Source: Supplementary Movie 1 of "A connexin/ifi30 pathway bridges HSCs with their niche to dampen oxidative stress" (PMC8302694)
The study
The authors examine how blood stem and progenitor cells (HSPCs) and the surrounding niche handle reactive oxygen species in the caudal hematopoietic tissue (CHT), a region in the embryo's tail. They manipulate the gene ifi30 and connexin channels, and follow the HSPCs.

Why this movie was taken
It is the control for a matching movie of embryos in which ifi30 is knocked down with a morpholino. The text says only "control embryos"; whether a control morpholino was injected is not certain. The embryo is a live, anaesthetised kdrl:mCherry;cmyb:GFP zebrafish in agarose at 28.5 °C. Red (mCherry) marks endothelial cells; green (GFP) marks HSPCs; overlap looks yellow. Single panel, CHT oriented horizontally. Each frame is a maximum projection of a confocal stack (20x objective, 7 µm steps), background-subtracted in green and, where needed, drift-corrected. One frame about every 7 min for about 6 h, from about 42 to 48 hours post fertilization. Scale bar 20 µm. No clock is printed.

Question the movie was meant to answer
How do the HSPCs in the CHT of a control embryo behave over this period?

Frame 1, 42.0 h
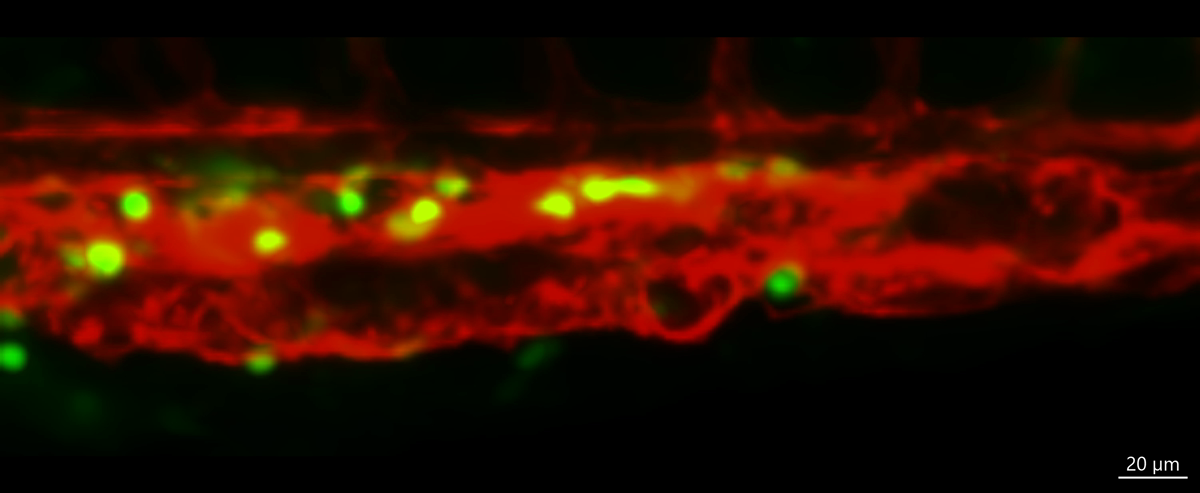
The caudal hematopoietic tissue is a temporary blood-forming niche, where newly made HSPCs lodge, divide and mature before later colonising the thymus and kidney marrow. From other work, HSPCs bud from the floor of the dorsal aorta from roughly 30 hpf, travel in the blood and lodge in this venous plexus (PMC9524573), where endothelial cells form a pocket around them and a stromal cell attaches to them (PMC9391045). Dividing HSPCs generate reactive oxygen species, which can damage them; the study asks how HSPCs and niche handle this load through ifi30 and connexin channels. This control provides the baseline for HSPC lodging, movement and division.

At 42 h the niche is already seeded but sparsely. kdrl:mCherry outlines the caudal artery, the intersegmental vessels rising from it, and below it the broad venous plexus. The mCherry-poor gaps in the plexus could be open vein or stroma between channels; a projection cannot tell them apart. About a dozen bright cmyb:GFP cells and several dimmer ones are present, mostly single, rounded and in the dorsal plexus beneath the artery. One elongated GFP profile could be a stretched cell or two touching cells. In the close-up, a round cell sits in a pocket at the ventral plexus edge, plausibly lodged, though a projection cannot show whether endothelium encloses it. Marker overlap may reflect mCherry inherited from hemogenic endothelium or simple superposition. The few GFP cells outside the plexus may not be HSPCs.

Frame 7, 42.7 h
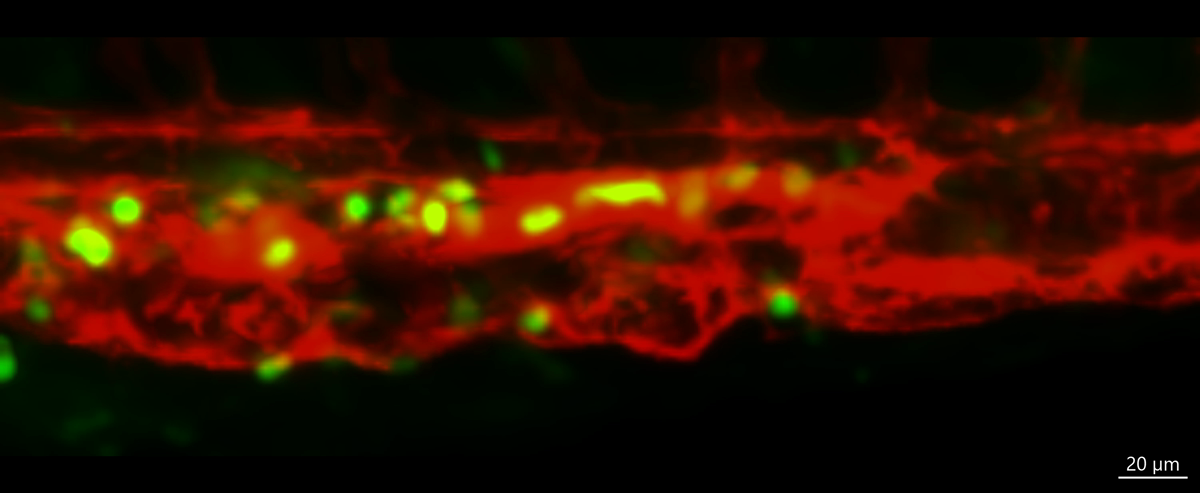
The niche now shows two HSPC behaviours: some cells hold their places while others pass through. Most bright cmyb:GFP cells in the dorsal plexus stay within about a cell diameter of their starting points, shifting and changing shape, as expected of cells adhering to endothelium or stroma. The cell in the ventral pocket also keeps its place for 40 minutes, strengthening the case that it is lodged. By contrast, GFP cells appear in the artery and in plexus gaps in single frames and then vanish, probably carried by blood flow too fast for 7-minute sampling. Some of these gaps must therefore be open vein rather than stroma, if the cells are indeed in the blood.

One cell appears at the ventral plexus by about 42.3 h and is still there, a candidate new arrival. The elongated profile alternates between two lobes and one, so touching cells remain possible; no division is clear. Around these cells the endothelium is remodelling: an oval gap opens beneath the dorsal plexus at 42.1–42.2 h and stays open, perhaps as a channel subdivides or a mesh between channels widens. From other work, such meshes grow, reshape and merge in this plexus by 48 h (PMC10706262).

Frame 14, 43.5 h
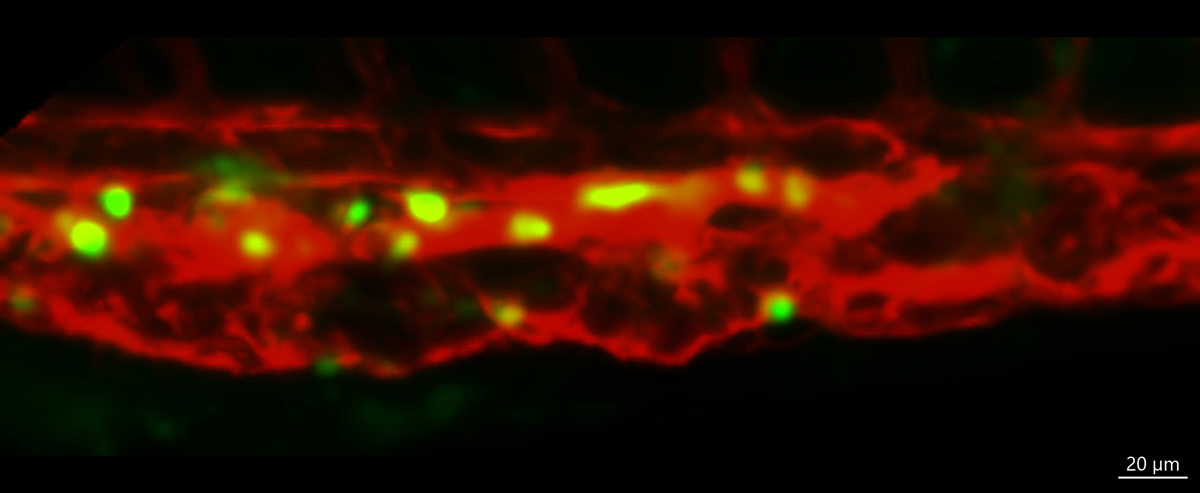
Lodged HSPCs are staying in the niche but making and breaking contact with each other, while another cell makes its way toward them. In the dorsal plexus, a cell reaches the elongated profile by 42.9 h, stays joined to it at 43.2 h, then rounds up apart by 43.3 h. This looks like neighbours meeting and separating; because the two started apart, the split is not evidence of division. Three lobes at 42.9 h also strengthen the idea that the elongated profile holds two cells. Another cluster beneath the artery repeatedly merges and separates, with no traceable division.

A GFP cell appears in a plexus gap at 43.0 h with a tapering end pointing toward the dorsal plexus, rounds up in the same place at 43.2 h, and by 43.3 h a cell lies about 9 µm away at the plexus's lower border, with a thin process toward the cluster. This looks like crawling rather than flow; it may have joined the cluster by 43.4 h. Along the ventral plexus, one cell shifts about 7 µm, probably by crawling, while the pocket cell keeps its place.

Beneath the dorsal channel, a larger gap clears between 42.9 and 43.2 h and persists, suggesting that a lumen or mesh is widening as endothelium rearranges, although slight specimen movement could expose a different depth.

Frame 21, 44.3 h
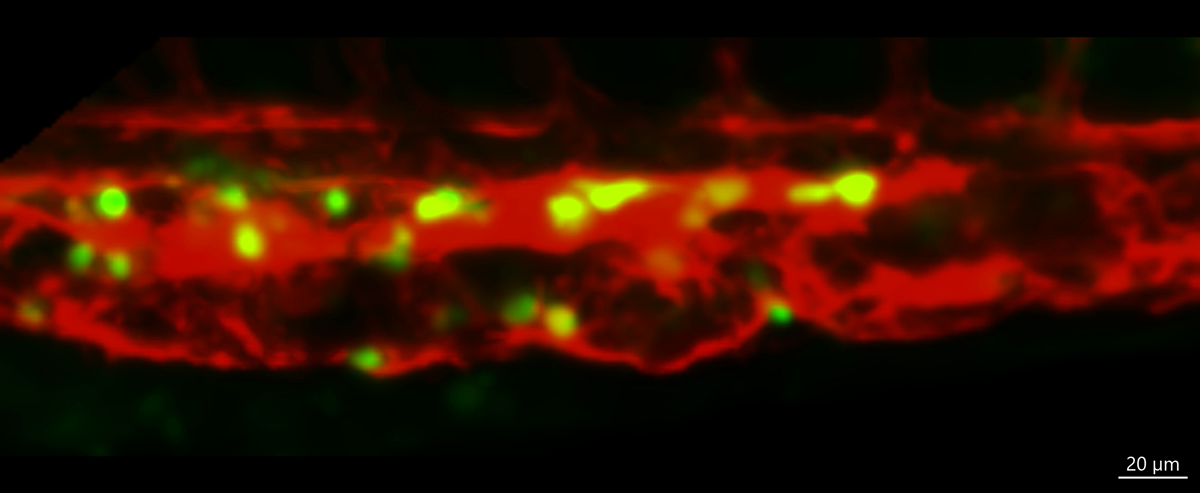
The niche probably gains HSPCs by arrival. At 43.8 h a large, bright cmyb:GFP cell sits in the caudal artery. At 44.0 h a similarly large, bright cell lies about 23 µm away, at the far edge of the dorsal plexus where it borders a dark space. By 44.1 h a bright cell is in the dorsal plexus itself, about 23 µm from that spot and below the first position, with a straight tail pointing toward the artery. It has rounded up by 44.2 h and touches an elongated neighbour at 44.3 h. If this is one cell, it did not cross straight from artery to plexus; it was probably carried or rolled through connecting channels before it held on, the tail being a tether or a shape drawn out by flow. Different cells in the blood could give the same sequence. The neighbour's brightening could reflect another arrival or superposition.

At the opposite end of the plexus, a large round profile becomes two-lobed at 43.8 h, with one bright and one dim part, and two smaller, separate cells lie there by 44.3 h. Division is possible, but the lobes are unequal and the pair carries less than half of the earlier GFP signal, so two overlapping cells parting, one of them changing depth, is at least as likely.

Additional GFP cells persist along the ventral plexus from about 43.6–43.7 h, while the pocket cell keeps its place. In the dorsal plexus, the previously separated cell moves about 11 µm and rejoins the elongated profile, so these contacts are reversible.

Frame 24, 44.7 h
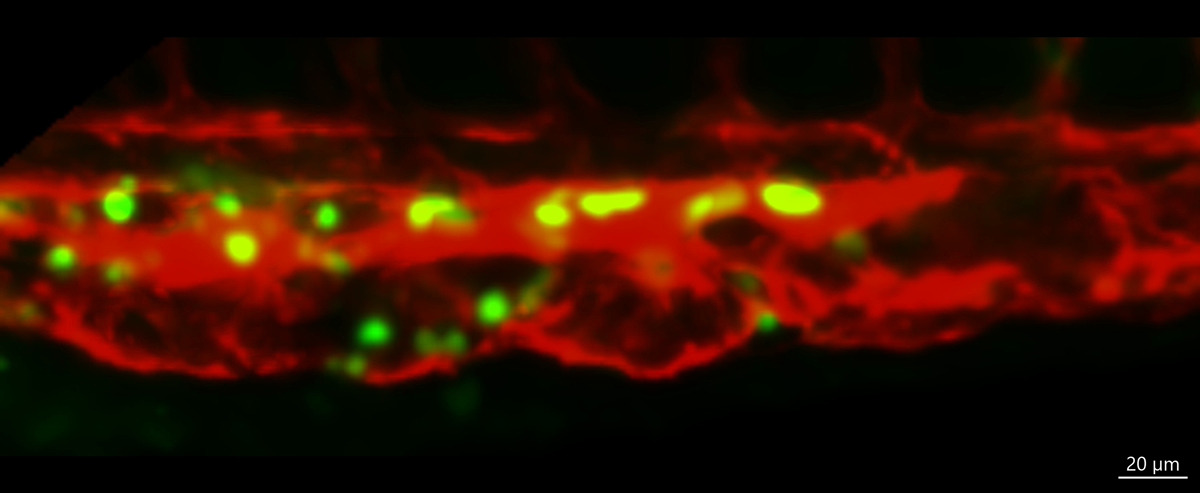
The ventral plexus is now where cells change fastest, with HSPCs converging, stretching and turning over there. Two neighbouring cmyb:GFP cells close up and overlap at 44.4 h. At 44.5 h one elongated profile remains, and by 44.7 h a bright round cell lies beside a thin, faint one. One cell may be squeezing along an endothelial strand, but the swap could also be cells coming and going in the blood.

A round cell appearing nearby at 44.5 h is replaced at 44.7 h by two smaller, equally dim, adjacent cells, a division candidate. However, another bright cell arrives close by in the same frame, so the parent could have moved on and been replaced.

In the dorsal plexus, the bright contacting pair becomes one oval profile that slides about 12 µm toward its neighbours between 44.4 and 44.7 h, suggesting crawling along the vessel, though overlap may hide the second cell. The two cells that parted at the opposite end persist and drift to about 16 µm apart. The pocket cell keeps its place.

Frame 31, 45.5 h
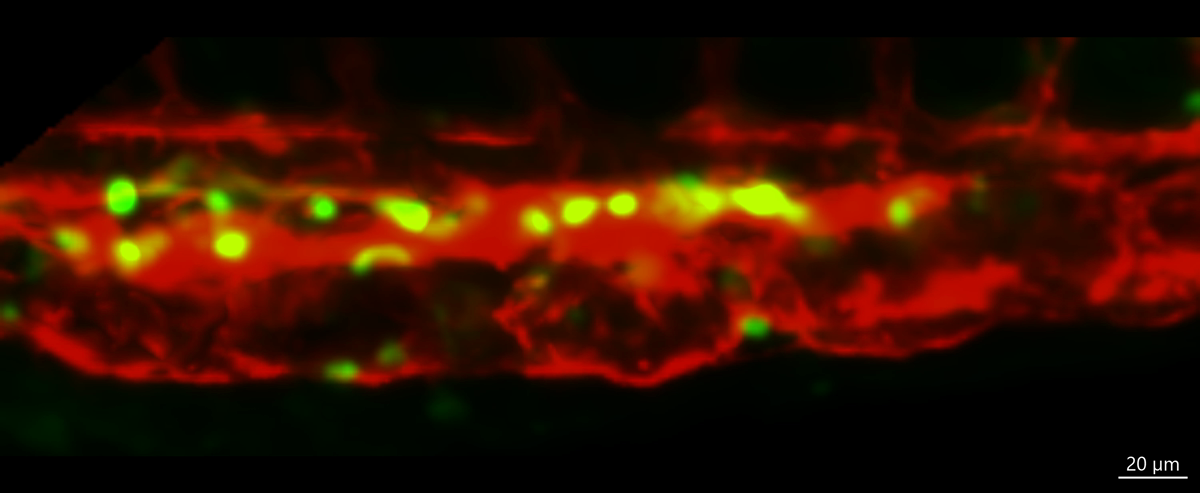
HSPCs are now filling the dorsal plexus while the ventral plexus is mostly visited. The bright ventral cmyb:GFP cells are gone by 44.9 h, another seen in a neighbouring gap at 44.8 h lasts one frame, and at 45.1 h a new group of bright cells appears across the same gaps and is gone in the next frame. These were probably passing in the blood, which suggests that much of this region is open vein. The two dim cells that replaced a round one at 44.7 h are still traceable at 45.0 h, and the pocket cell keeps its place.

In the dorsal plexus, an elongated profile resolves at 44.9 h into two cells that stay apart, about 12 µm between centres by 45.5 h. This could be division, but it showed no mitotic rounding beforehand and had looked like two touching cells before, so separation is more likely. Beyond the largest bright HSPC, a cell appears by 44.9 h and persists, a candidate newly lodged cell; on the other side, a bright round profile lies against the largest HSPC at 45.3 h. Another cell bends into a crescent at 45.5 h along the plexus's lower border, suggesting adhesion to endothelium.

The endothelium keeps remodelling: a strand between ventral gaps shortens, and the nearby ventral wall thins to discontinuity from about 45.2 h, though changing depth could contribute. The oval gap beneath the dorsal plexus starts to close at 45.5 h.

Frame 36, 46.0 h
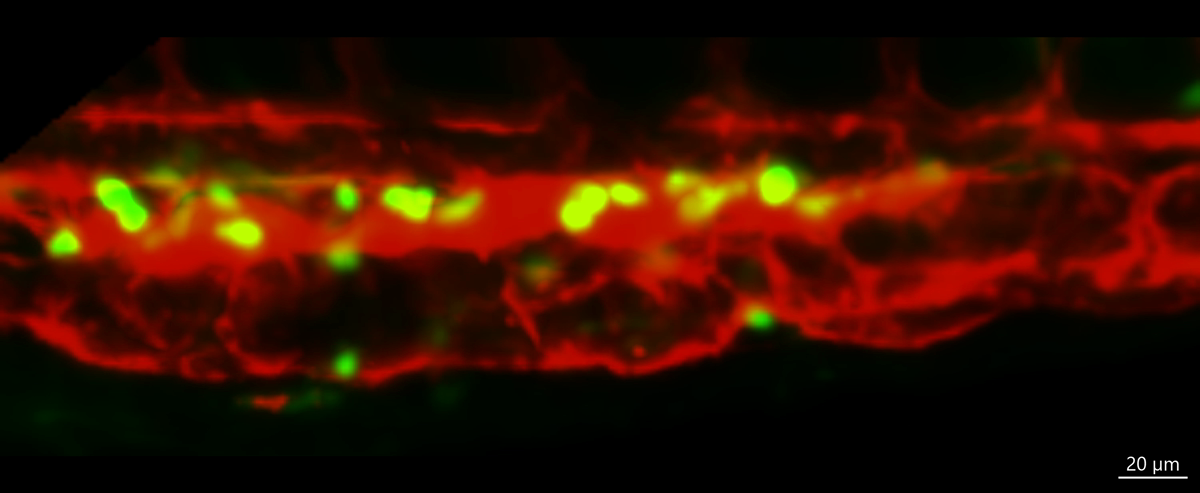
HSPCs in the dorsal plexus are clustering by moving short distances and touching, with no clear division. At one end, the bright round cmyb:GFP cell becomes a pair at 45.9 h just as the cell below it disappears from its place. That cell probably moved up about 5 µm to make contact, so the pair only mimics division. Midway along, a cell bends, stretches and closes up on one of the cells that separated earlier. The largest HSPC rounds up from 45.7 h, which could precede mitosis or simply reflect weaker adhesion.

Other contacts do not last. The crescent cell compacts and is replaced by dimmer cells by 45.8 h. The candidate newly lodged cell beyond the largest HSPC has a comma-like tail pointing toward the artery at 45.5 h; at 45.6 h a dimmer cell lies about 10 µm away in that direction, at the upper border of the plexus, and is still there at 46.0 h. This looks like the same cell crawling to a new place, though loss of one cell and arrival of another would look similar. Visitors to the ventral plexus come and go, whereas the pocket cell remains. Outside the ventral wall, an mCherry-bearing body shifts position from 45.8 h, possibly endothelial debris carried by a macrophage.

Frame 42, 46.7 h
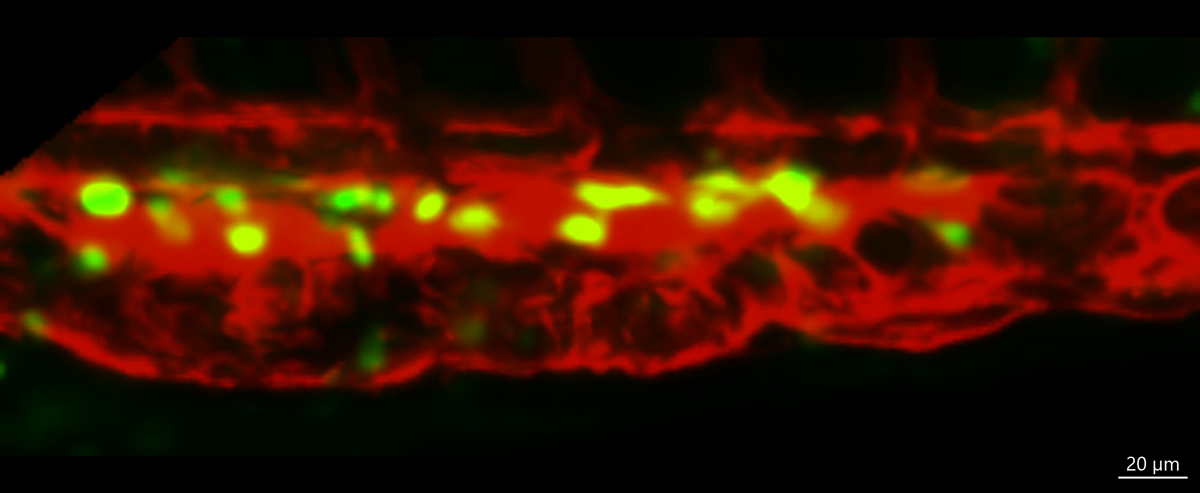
HSPCs in the dorsal plexus are swapping partners rather than clearly multiplying, while occupancy of the ventral wall proves reversible. Midway along, two touching cmyb:GFP cells part by 46.2 h, and one shifts several micrometres to join another neighbour. Nearby, the oblique profile resolves into two cells, one joining the adjacent cell in a long profile. At one end, the pair that met at 45.9 h closes into a single large oval by 46.6 h; its area stays close to that of the two cells, so they probably overlap. The largest HSPC loses its round shape at 46.3 h and presses against neighbours already there, so its rounding was probably not mitosis, though overlap could hide a division.

The pocket cell, in place for more than 4 hours, is gone by 46.4 h: long residence here is not permanent lodging. The other bright cell on the ventral wall does not leave but dims and stretches away from the wall at 46.7 h.

Further along, a GFP cell appears at 46.2 h beside a plexus gap, fades, then brightens at 46.6 h and tapers toward the dorsal plexus, plausibly crawling, although a second arrival may have replaced it. The gap rounds, but the plexus texture changes broadly then, so altered depth may contribute.

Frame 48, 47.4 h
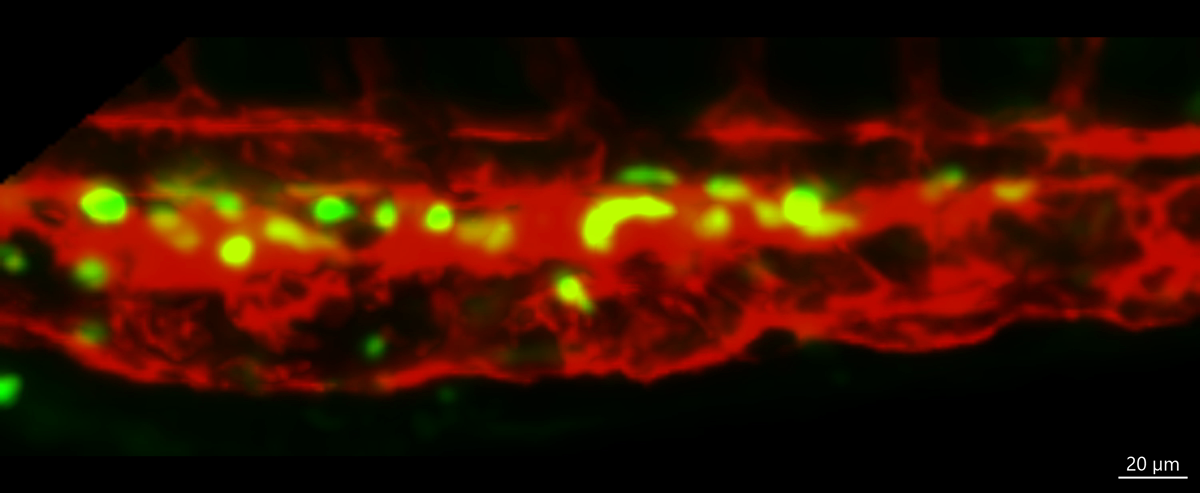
HSPCs keep crawling along the dorsal plexus, and the ventral plexus gains another candidate for lodging. The tapering cmyb:GFP cell beside the plexus gap shifts about 8 µm and reaches the dorsal plexus by 47.0 h, which strengthens the case for crawling over replacement. From 47.1 h it travels on along the plexus's border, away from the largest HSPC, covering about 18 µm by 47.4 h in steps no longer than about a cell diameter, so entry into the plexus did not mean settling. On the other side of the largest HSPC, a cell spreads from the cluster at 47.2 h and lies flattened between artery and plexus, about 10 µm further on, by 47.4 h, probably having crawled along endothelium.

Midway, a round HSPC closes onto its elongated neighbour by 47.2 h, forming a lasting hook. Further along, cells bend around a gap as an arc at 47.2 h and resolve into two cells at 47.3 h; two were already there, so this needs no division. An adjacent oval becomes two-lobed from 47.0 h but never separates, so overlap or division remains open.

Dim cells along the dorsal plexus's lower border at 47.1 h vanish by the next frame, probably in transit. The cell that stretched off the ventral wall rounds up about 6 µm from its old place by 47.4 h. A bright cell appearing on ventral strands at 47.3 h remains and develops a tail, perhaps adhering or crawling.

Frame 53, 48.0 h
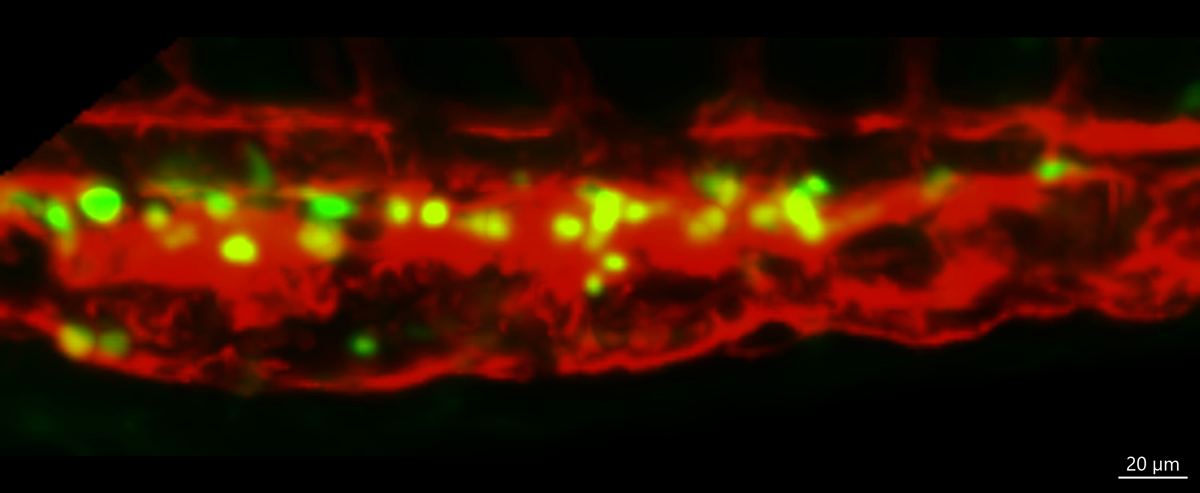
The niche gives its clearest division candidate yet, in the cell on the ventral strands. That cmyb:GFP cell retracts its tail by 47.5 h, is round from 47.7 h, holds its place, and is replaced at 48.0 h by two smaller, touching cells that together carry nearly all of its GFP signal. Rounding followed by halving fits mitosis. With only one frame afterwards, replacement by two passing cells is not excluded.

A GFP cell outside the vessel extends a thin process toward the ventral wall at 47.5 h and reaches it by 47.7 h; an elongated cell then lies along the wall. This looks like crawling and perhaps entry, but a myeloid cell could do the same.

Dorsal HSPCs keep travelling. The cell moving along the plexus border has covered about 30 µm since 47.1 h when it stops at 47.7 h, and holds there to 48.0 h. At the opposite end, a round HSPC stretches at 47.9 h and a cell lies about 18 µm away, tail behind, beside the large oval profile at 48.0 h; another shifts about 12 µm at 47.9 h to join a cell beneath the artery. The hook resolves into at least three cells, from separation, recruitment or division. A brief cluster further along at 47.7 h probably washed through.

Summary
The caudal hematopoietic tissue holds HSPCs in a venous plexus, where they meet endothelium, stroma and each other; from other work, HSPCs lodge in endothelial pockets there (PMC9391045) and expand before leaving for the kidney (PMC9524573). Here the niche stayed occupied and became fuller, from about 20 cmyb:GFP cells (14 of them bright) early on to about 30 (24 bright) by 48.0 h, although overlap, depth and passing cells make these counts approximate. Most resident HSPCs lay in the dorsal plexus beneath the artery. One stayed within about 11 µm for all 6 hours; others crawled and joined and left neighbours (43.5 h, 46.0–46.7 h, 47.2–48.0 h), and one travelled about 30 µm along the plexus border between 47.1 and 47.7 h. Ventral cells were less stable: more of them appeared for a single frame, as at 44.8 and 45.1 h, probably in the main venous stream, and the pocket cell left by 46.4 h after more than 4 hours. A bright cell in the artery at 43.8 h, and similar ones at the plexus edge at 44.0 h and inside it from 44.1 h, suggest arrival and lodging. Division candidates appeared at 43.8–44.3, 44.7 and 48.0 h, the last being the strongest. Meanwhile the endothelium kept remodelling, opening and closing gaps.

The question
Partly. In this control embryo, HSPCs persist in the niche, mostly in the dorsal plexus, while changing shape, crawling and exchanging contacts; the frames at 42.0, 43.5, 45.5, 46.7 and 48.0 h show this well. The population appears to grow by roughly half, through some mix of arrival and division that I cannot separate. The best lodging evidence is at 43.8–44.3 h and the best division evidence at 47.7–48.0 h, but neither is conclusive at 7-minute sampling in a projection. No general loss or obvious fragmentation of HSPCs is seen. The movie does not report reactive oxygen species, ifi30 or connexin activity, and one embryo cannot establish an ifi30 effect without its matched knockdown.

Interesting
First, HSPCs repeatedly join and part, especially in the dorsal plexus. These contacts could permit signalling or junctional coupling, or merely reflect crowding. I am fairly sure of the close approaches, but not of membrane contact. Sparse membrane labelling with fast, fine-step imaging would test contact; dye or calcium transfer would test coupling.

Second, a GFP cell outside the ventral wall extends a process and seems to reach the vessel at 47.5–47.7 h. It could be an HSPC entering the plexus or a patrolling myeloid cell. Confidence is low; a macrophage or neutrophil reporter and photoconversion of that cell would decide.

Third, residence may follow flow. In the study's untreated globin:GFP embryo at 48 h, blood runs strongly through a broad ventral vein and the channels above it, while the zone just beneath the artery carries little. That matches the stable dorsal cells and passing ventral ones here, but they are different embryos and this movie shows no flow directly. Plexus gaps also open and close, and the ring-like ventral pocket at 42.0 h is not recognisable at 48.0 h, so remodelling may create or remove lodging sites; I am moderately sure of the remodelling, since imaging depth also varies, and unsure of any link to HSPCs. Three-dimensional tracking with a flow tracer, before and after slowing flow, would test both.

